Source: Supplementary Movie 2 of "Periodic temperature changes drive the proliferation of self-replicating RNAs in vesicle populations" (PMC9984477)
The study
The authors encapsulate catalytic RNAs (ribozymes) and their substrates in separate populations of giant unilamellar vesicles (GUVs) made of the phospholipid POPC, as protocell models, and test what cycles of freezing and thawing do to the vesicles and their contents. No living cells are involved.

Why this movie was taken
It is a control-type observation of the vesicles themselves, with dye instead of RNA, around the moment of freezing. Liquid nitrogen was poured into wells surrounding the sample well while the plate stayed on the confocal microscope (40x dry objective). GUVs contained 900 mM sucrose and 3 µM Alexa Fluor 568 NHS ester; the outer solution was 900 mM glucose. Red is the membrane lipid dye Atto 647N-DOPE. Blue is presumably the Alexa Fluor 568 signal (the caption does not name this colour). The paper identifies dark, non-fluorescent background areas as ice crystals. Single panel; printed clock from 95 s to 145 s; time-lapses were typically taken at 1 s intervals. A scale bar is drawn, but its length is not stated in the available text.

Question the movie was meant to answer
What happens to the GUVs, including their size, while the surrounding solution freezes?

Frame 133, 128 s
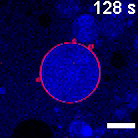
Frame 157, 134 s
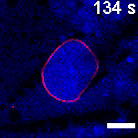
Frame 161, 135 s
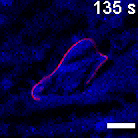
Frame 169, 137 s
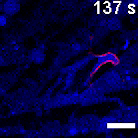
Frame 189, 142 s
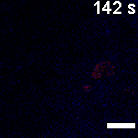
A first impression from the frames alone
Ice opens the vesicle within about two seconds, with little osmotic warning. Frames: at 132 s the Atto 647N-DOPE outline is closed and nearly round. At 134 s it is squeezed and cornered. At 135 s it is stretched, with a wide gap, a hooked end at one side and a spike at the other. By 137 s the long flank has left the section and the former lumen has lost most of its dye contrast. Knowledge: freezing outside can remove water osmotically or damage a vesicle mechanically. Inference: lamellar ice tore or sheared the bilayer faster than it could dehydrate. The hooked end could be a retracting torn edge. A closed vesicle wrapped around an ice plate out of plane could give a similar single section.

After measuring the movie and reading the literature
Ice opens one giant vesicle within seconds
In the one vesicle filmed as ice arrived, the round membrane was squeezed and then opened between two images one second apart, ice spread through its former contents, and a small piece closed again; the authors already describe this as ice-provoked rupture.

What could not be tested comes first. There is no z-stack and no second dye outside, so a pore cannot be proved. The event is one vesicle (1 of 1 filmed while ice arrived), and neither of the two other movies gives a clean repeat. Across the opening step itself, 134 to 135 s, the background pattern changes so much (correlation 0.05, at best 0.43 after shifting) that focus is not controlled.

What is seen is still clear. At 133 s long dark ice bands are in view and the 20 um vesicle is a taut, closed circle. At 134 s it is squeezed (axis ratio 1.28), closed, and dimmer on one side. At 135 s the outline is open, hooked and spiked, and dark plates cross the former lumen. The long flank is gone by 136 s, and lumen dye falls from 156 to 68 between 134 and 137 s. The images are about 1 s apart, each repeated four times.

An intact vesicle wrapped round a plate should leave membrane between plate and dye. Red there is 1-1.6, against 165-205 on bright membrane, and its red/blue ratio equals bleed-through. Some faint tilted membrane at 135 s remains possible. After 135 s the ice pattern stays in register (0.71-0.83), so the later loss of the flank is not refocusing. By 139 s a small closed vesicle has formed, 5.9 um at 145 s. I put a real ice-caused opening at 80%.

The cause is not settled. A taut outline and no dye rise argue against prior dehydration, so 'little osmotic warning' fits this vesicle. But the squeeze at 134 s needs only about 1% extra area, and calculated osmotic shrinkage in 2 s spans 0.2-3.6 um with assumed permeability. POPC is near its -2 C transition. 'Tore' and 'retracting edge' are inference.

Other vesicles narrow the claim. Movie 3's vesicle appears before freezing (117 s) and is round among ice at 153 s, so ice arrival need not destroy a vesicle. Its later opening coincides with a background jump (0.47 against 0.86-0.95) and no longer counts as a repeat. A second labelled vesicle lies closed in the ice of this movie, history unknown.

The authors already report the main result: the caption says ice provokes rupture, with occasional recovery to smaller vesicles, and Supplementary Fig. 17c shows this vesicle at 129, 135, 138 and 145 s. New are only the one-second timing and the unlined plates, in one vesicle.

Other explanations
1. Closed vesicle wrapped around an ice plate, opening only apparent (about 12%). For: single plane; red total partly recovers; focus uncontrolled at the opening step. Against: no membrane between plates and dye bands (red at bleed-through level), texture then stable while the flank vanishes. Not excluded without a stack.
2. Osmotic dehydration as main cause (about 25%). For: ice concentrates the brine; permeability at the actual temperature unknown. Against: no floppy outline and no dye rise first.
3. Ice nucleated inside first (about 10%). For: dye dims on one side while the outline is closed at 134 s. Against: dark ice lies outside first, no lumen pixel under 50 at 134 s.
4. Pure focus or display artefact (about 5%). For: texture is lost at 134->135 s. Against: the changed shape and unlined bands persist for 5 images in stable texture; a small vesicle remains; the authors' figure shows the same shapes at higher resolution.
5. Cold-weakened membrane near the lipid transition with ice as the last push: compatible with the main explanation, not separable. (2, 3 and 5 concern the cause and can overlap.)

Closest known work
Nearest opened: PMC9984477 (source, passages, figures): same event and same vesicle, already named ice-provoked rupture. What is left: the one-second timing, absence of membrane lining on plates in the lumen, no sign of prior dye concentration; all n = 1.
PMC13737446 (passages opened): liquid-nitrogen freeze-thaw often ruptures GUVs; population data, no ice-arrival imaging in passages read.
PMC13639342 (passages opened): says liquid-nitrogen freeze-thaw likely involves membrane disruption and reconstitution; cites Peter & Schwille 2023, ChemSystemsChem e202300008, which I could not find to open and which may contain more.
PMC9603853 (review, passages opened): mechanical ice stress, piercing and osmotic gradients as known liposome damage.
PMC6179263 (passages opened): in rapidly frozen cells membranes are a main target; notes an argument that ice piercing bilayers is unlikely, against 'tore'.
PMC7875999 (abstract only): objects meeting a solidification front; not vesicle rupture.

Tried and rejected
Movie 3 as a repeat: withdrawn, texture jumps at the same step. First threshold called intact images 'open' (103, 127, 159); replaced by polar tracing. Slow diameter decline as dehydration: rejected, focus drifts and dye does not rise. Dye conservation: not testable. Osmotic bound: does not decide. Inner and outer plate directions: inner 139-143 degrees, outer 151-174 with low coherence, so continuity is not shown. A smoothed-red count in the lumen gave 1-16% of pixels above background + 3 sd after opening (49% in the intact vesicle at 133 s, from bleed-through), highest at 135 s, so some faint tilted membrane at 135 s is possible.

